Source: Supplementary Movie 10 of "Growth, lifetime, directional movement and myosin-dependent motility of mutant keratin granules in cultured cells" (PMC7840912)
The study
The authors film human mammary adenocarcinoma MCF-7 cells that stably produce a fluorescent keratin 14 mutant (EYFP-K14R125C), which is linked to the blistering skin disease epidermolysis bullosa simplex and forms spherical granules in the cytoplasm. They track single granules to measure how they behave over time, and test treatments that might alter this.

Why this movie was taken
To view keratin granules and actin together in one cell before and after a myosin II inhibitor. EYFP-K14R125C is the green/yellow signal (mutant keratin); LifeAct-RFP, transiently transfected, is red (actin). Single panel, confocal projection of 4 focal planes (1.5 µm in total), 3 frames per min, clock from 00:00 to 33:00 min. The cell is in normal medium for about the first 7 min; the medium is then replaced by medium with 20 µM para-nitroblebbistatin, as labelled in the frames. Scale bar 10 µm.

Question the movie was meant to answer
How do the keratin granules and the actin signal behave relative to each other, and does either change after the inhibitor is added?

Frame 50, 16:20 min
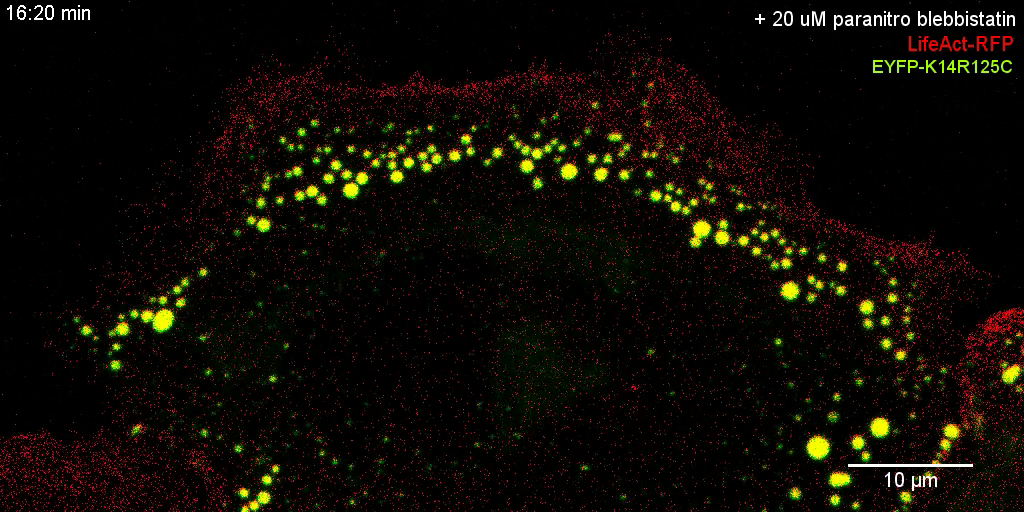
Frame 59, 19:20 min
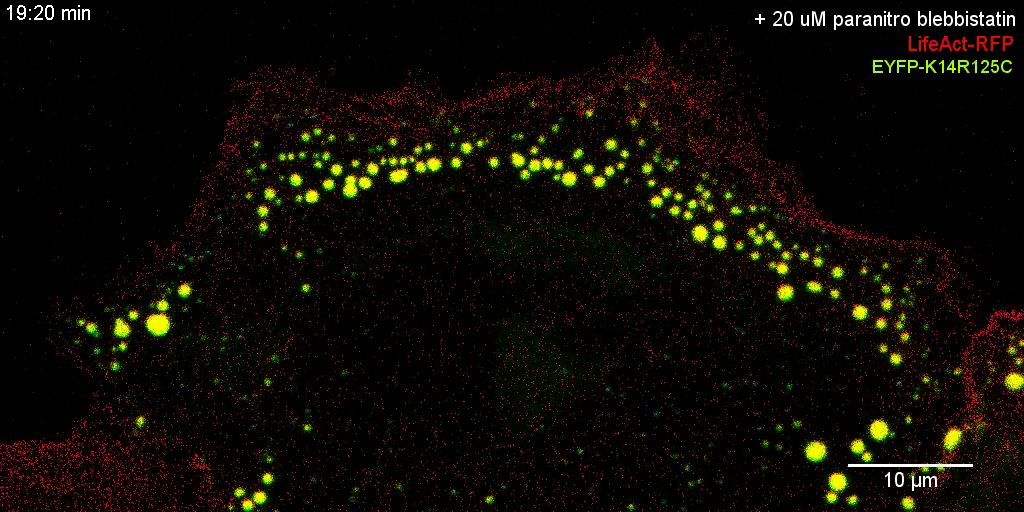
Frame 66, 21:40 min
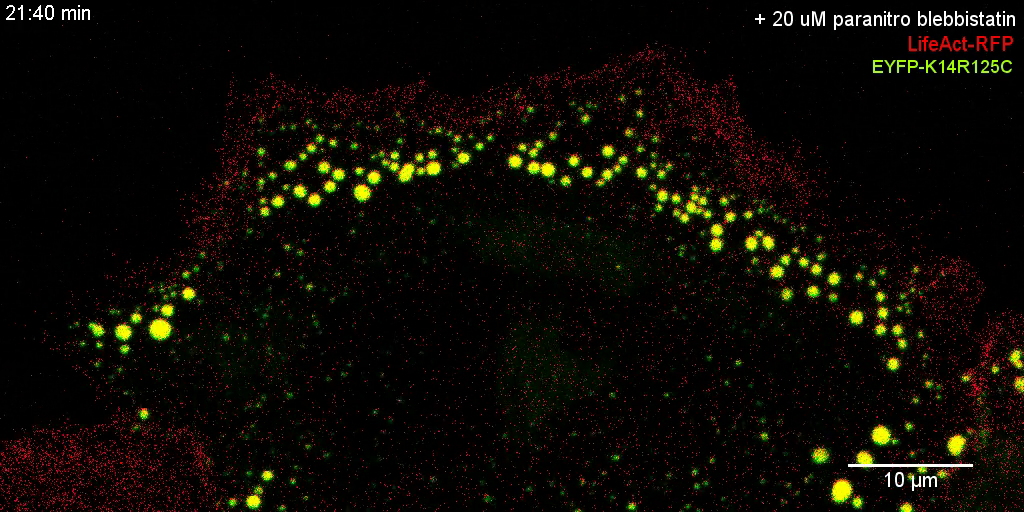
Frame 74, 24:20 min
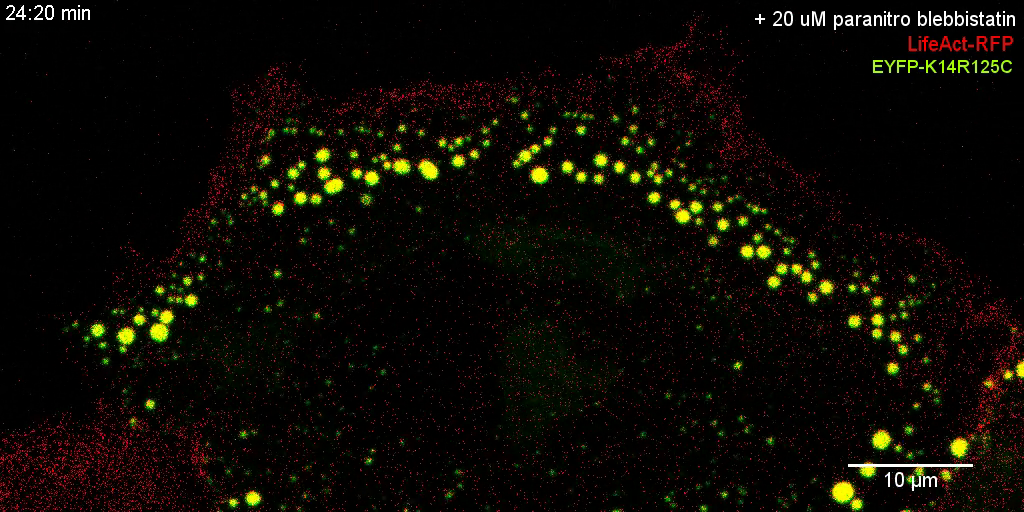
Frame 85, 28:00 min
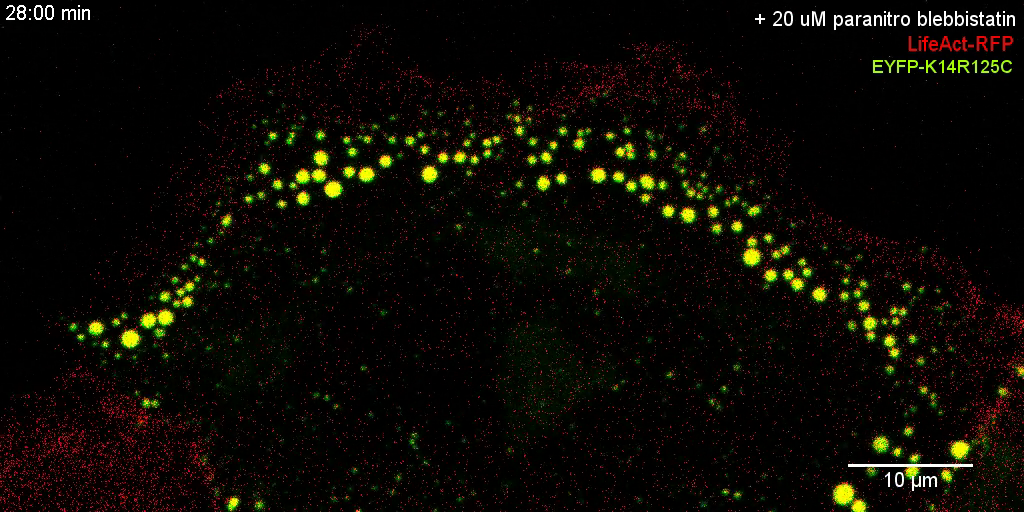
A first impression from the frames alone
A thinned stretch of arc is repopulated by a single-file chain of small granules after the actin sheet re-spreads there. Seen: the left flank drew in to a thin concave rim at about 08:40, and around 16:00–21:00 the arc there has few granules and a step. The LifeAct sheet widens from about 16:20 and again by 21:40, and by about 26:20–33:00 a line of small, similar granules bridges the gap. Inference: granule supply may need a local lamella or new adhesions, so protrusion and granules could be coupled over minutes although their movements are uncoupled over seconds. The notes treat actin and granules as largely uncoupled and do not test this delay.

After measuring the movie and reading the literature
Mutant keratin granules reappear after cell edge re-spreads
On one side of a cell the row of mutant keratin granules ran empty as the edge drew back, and tiny new granules appeared in place a few minutes after the edge spread out again; a second cell that spread in most directions showed the same order, but most other edge movements in the first cell did not.

The arc of mutant keratin granules is a standing pattern: granules are born near the edge, drift in, grow and disappear. If supply stops in one place, the arc there should empty. The reader's observation, that one flank emptied and refilled, is real. Its explanation is less secure in this movie, so the contrary tests come first.

In Movie 10 most edge movements were not followed by new granules. Of ten widening events births rose by two or more in two, both in the flank, and fell in four; after seven retractions births rose in four. The pooled lagged correlation is not above chance (0.15, limit 0.19), although weak coupling would have been missed. The second widening of the same flank brought almost no extra births.

What is seen in the flank: the actin sheet shrank to about 2 µm outside the arc line near 13:00, then widened to about 5 µm from 15:20. Granule signal fell from 53,000 to 1,000 by frame 58. Faint specks came at 17:00 and the gap then filled. All 18 tracks in the final gap window were first detected late and faint, 17 at or after frame 55, and 16 shifted less than 0.8 µm along the arc; three deep ones are not chain granules. The chain was built in place. One retreat and refill cannot show that re-spreading caused it.

Movie 9 is the better test, since that cell spread in most directions. Births rose in 15 of 15 advancing sectors, about twofold, and changed by 0.7-1.3 fold in the three others. Inside the old edge births fell; beyond it they appeared. Edge speed led births by about 2-4 min. These results hold over three edge thresholds and two track lengths, and each correlation ranked first of 18 sector rotations, p about 0.06 (a check shows it by eye). First-crossing lags were positive in 13 of 15. Against it, sheet width itself correlates negatively with later births. It is one cell; its edge is the myosin sheet, short of the membrane; and flattening into the focal stack is not excluded. In Movie 7, one cell without spreading, the drug gave no rise in births.

The order is known: in EGF-treated MKN1 cells protrusions are keratin-free, then adhesions form, then keratin forms beside them. The source shows peripheral birth (Fig. 3C) and start and end stills, but no birth rates or delay in Figs 3, 7 and 8. What is left as new is the mutant-granule case under myosin inhibition. The role of adhesions is untested; it needs an adhesion marker, membrane-labelled edges, local forced protrusion and many cells.

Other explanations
1. Slide-in or outward carriage (the Fig. 8 legend says relaxation moves granules outward): against, 18 of 18 chain tracks start faint in place (3 deep ones are not chain granules) and 954 against 15 tracks in Movie 9; some carriage of older granules is possible; 0.08 as main cause. 2. Steady supply and chance depletion in the Movie 10 flank: for, 7 of 10 widening events without a rise and births after retraction; against, Movie 9; about 0.4 for this flank. 3. Geometry: granules cannot lie outside the old edge before it moves. It explains the location; it does not by itself explain the delay or the doubled births in a band of fixed width. 4. Flattening brings more peripheral cytoplasm into the 1.5 µm stack, or thins it so that faint granules show: cannot be tested here; 0.2. 5. Drug acts on nucleation directly: Movie 7 births per 10 frames 65, 89, 58, 63, 80, 64, 72, 51, mean granule envelope within 0.3 µm though single sectors moved -0.4 to +1.1 µm, one cell; unlikely. 6. Display or bleaching: local green falls and recovers after the frame 23 step; not the cause.

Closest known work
Nearest opened: PMC3459943 (passages), EGF-treated MKN1 cells with wild-type HK18-YFP: actin protrusions are keratin-free at first; stabilised lamellae gain focal adhesions, then keratin forms beside them and moves inward (n = 5 cells for adhesion, actin and keratin). Same: protrusion first, local keratin formation minutes later. Left as new: mutant granules, under myosin II inhibition, with a birth rate per sector and a delay, in one clear cell. PMC7840912 (source, opened): peripheral birth, no link to edge advance found. PMC7177522 (opened by word search): only reference-list hits. PMC2063835 (adhesions as hotspots for keratin precursors): not available, known only by citation. PMC7010626, PMC7924876: search openings only.

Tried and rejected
Single fixed red threshold for the margin (caught filopodia; replaced with thresholds 0.3 and 0.45, same result). Pooled sector correlation in Movie 10: not above null. Event average in Movie 10: against the claim (2.5 to 2.1 after widening, 1.4 to 2.9 after retraction). Movie 9 width correlation: wrong sign at positive lags. Slide-in, drug-alone and display-step accounts. Fixed old footprint in Movie 9: births fall there, so this is relocation with a net rise. Focal flattening could not be tested.

